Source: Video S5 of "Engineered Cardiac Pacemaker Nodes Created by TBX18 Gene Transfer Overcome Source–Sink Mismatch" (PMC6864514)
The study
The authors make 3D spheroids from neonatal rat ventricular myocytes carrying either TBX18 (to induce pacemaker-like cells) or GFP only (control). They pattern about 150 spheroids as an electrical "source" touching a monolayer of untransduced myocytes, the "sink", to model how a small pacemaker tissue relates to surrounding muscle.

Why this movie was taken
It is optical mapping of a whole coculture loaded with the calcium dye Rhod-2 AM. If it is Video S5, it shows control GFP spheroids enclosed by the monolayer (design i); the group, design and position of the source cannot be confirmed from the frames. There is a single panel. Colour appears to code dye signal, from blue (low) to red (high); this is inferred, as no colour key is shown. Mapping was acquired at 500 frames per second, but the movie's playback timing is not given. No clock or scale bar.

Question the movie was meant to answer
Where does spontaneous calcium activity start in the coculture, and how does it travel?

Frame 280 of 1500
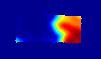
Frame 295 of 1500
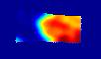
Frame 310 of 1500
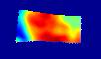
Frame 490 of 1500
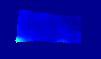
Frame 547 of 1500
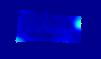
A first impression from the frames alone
A strip with its own conduction and calcium recovery lies beside the starting edge, possibly the unseen source-sink border. Seen: the front runs slowly and nearly parallel to the short edge just inside it (frames 557, 856, 1498), then speeds up beyond it. In recovery, from the third beat on, a border at about the same depth divides an early-clearing strip at the edge from interior tissue that stays raised (frames 685, 728, 984, 1326, 1369). The notes describe the slow stretch and the raised zone, but not the strip as one compartment. Established: current crossing from a small source into a larger load, or across a change in coupling or thickness, can delay conduction. Inference: the delay and the recovery border may mark one structural junction, perhaps between spheroid-rich and sheet tissue. That would question the assumed enclosed design. Early activation of the strip explains part of its early clearance, but not the later-activated middle clearing below the zone just inside it.

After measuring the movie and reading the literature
Calcium waves slow just inside their starting edge
In one heart-cell sheet, all four complete beats slowed to roughly 60% of mid-sheet speed in the same band just inside the edge where they start, and late calcium was highest there; the strip at the edge itself is not clearly a compartment of its own, and the cause is untested.

The tests that would settle the cause are missing: no GFP or brightfield image of this dish, no pacing from the far end, no raw data. The design is itself unconfirmed. What follows concerns one dish.

Every complete beat starts at the right-hand short edge. The first reader saw a strip there with its own conduction and recovery, perhaps bounded by the source-sink junction.

The slow stretch is real but lies inside the strip. In 4 of 4 beats and all five row groups the wave is slower at x=63-69 (0.44-0.58 px/frame) than in mid-sheet (0.67-1.07). Maps repeat at 0.94-0.97 and the averaged profile holds at five thresholds. The strip reads fast, as does the opposite edge, probably a boundary or smoothing effect.

The strip is not clearly an early-clearing compartment. From local activation, its half-recovery is the longest of three regions in 3 of 4 beats. Its low brightness at a fixed frame is mostly activation order, though by the last beat it sits below prediction (0.076 against 0.096). The zone inside it is the outlier: late signal and D75 are highest in 4 of 4 beats, and activation order underpredicts it in 4 of 4. The border is a fall over about seven columns, steepened by compression.

Slowest conduction and highest late signal fall within two columns of each other in 4 of 4 beats. Away from the edges they correlate at -0.30 to -0.71, and sideways-shifted maps rarely match this (0-1 of 42). Including the edges weakens it to -0.10 to -0.55. The slower upstroke that I first counted as support is explained by blur (R2 0.86). The late signal also grows with a rising baseline, so drift may contribute.

Movie s007 shows the pairing in 5 of 5 beats, at compact spots, without a full-width band. Coarsely decoded s006, s008 and s009 do not show it.

Altered tissue is my leading reading, at about 45%; spheroids specifically, 25%. A centred embedded source would end near the band if the scale holds, so the finding need not question the enclosed design; but the band is full-width and the source mould half-width. Pure loading or wavefront effects remain open.

The passages and Figures 3-7 of the source paper that I opened do not report this. Regional slowing with prolonged recovery is known from locally seeded rat cocultures (PMC5644204). What is left as new is a possible calcium counterpart in one dish.

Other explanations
1. Source-sink loading at a junction, without altered cells. For: delay just inside the origin, full width. Against: does not obviously prolong late calcium; only one direction of travel, so untested. About 20%.
2. Wavefront or boundary effects near an edge focus. For: speeds read high at both short edges (2.45 px/frame at x=19, 1.83 at x=77), so the strip's high speed is probably of this kind. Against: the front is nearly straight in the band, yet it is slower than mid-sheet. About 20% for the slow band.
3. Codec or display artefact. For: block-edge steepening. Against: 4 of 4 beats, five thresholds. About 5% for the slow band, 25% for border sharpness.
4. Dye, motion or baseline drift. For: resting level rises in the zone. Against: zone D75 is already longest in beat 2. About 35% as a contributor to the late signal.
5. Activation order. Explains most of the strip's low fixed-time level, but underpredicts the zone in 4 of 4 frames tested.

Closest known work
PMC5644204 (opened in passages), nearest: human progenitor cells seeded locally in neonatal rat ventricular monolayers give slow conduction (5.6 against 13.4 cm/s), reduced upstroke velocity and prolonged action potentials. Same: regional slowing with prolonged recovery in a patterned rat coculture. Differs: non-myocytes, voltage electrodes. Left as new: only a possible calcium-recovery counterpart in a single dish of unconfirmed design.
PMC6610482 (opened in passages): delay or block beyond a narrow-to-wide transition in human atrial-like sheets. Same: possible source-sink delay. Differs: patterned geometry and pacing.
PMC6864514 (source, opened in passages): slower velocity inside TBX18 spheroids; not this band.
PMC8249938 (abstract only): light-sensitive spheroids pacing cardiac cells; abstract does not mention such a band.

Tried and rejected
Strip as an early-clearing compartment: not supported; its D50 is the longest in 3 of 4 beats. Slow upstroke as separate evidence: withdrawn, blur over local speed fits it (R2 0.86). Codec as sole cause of the border, and activation order as sole cause of the zone: not supported. Threshold dependence of the slow band: none from 20 to 80%. The pairing as general to these cocultures: not supported by s006, s008 or s009. Rings in the s008/s009 speed maps follow coarse sampling and were not used.

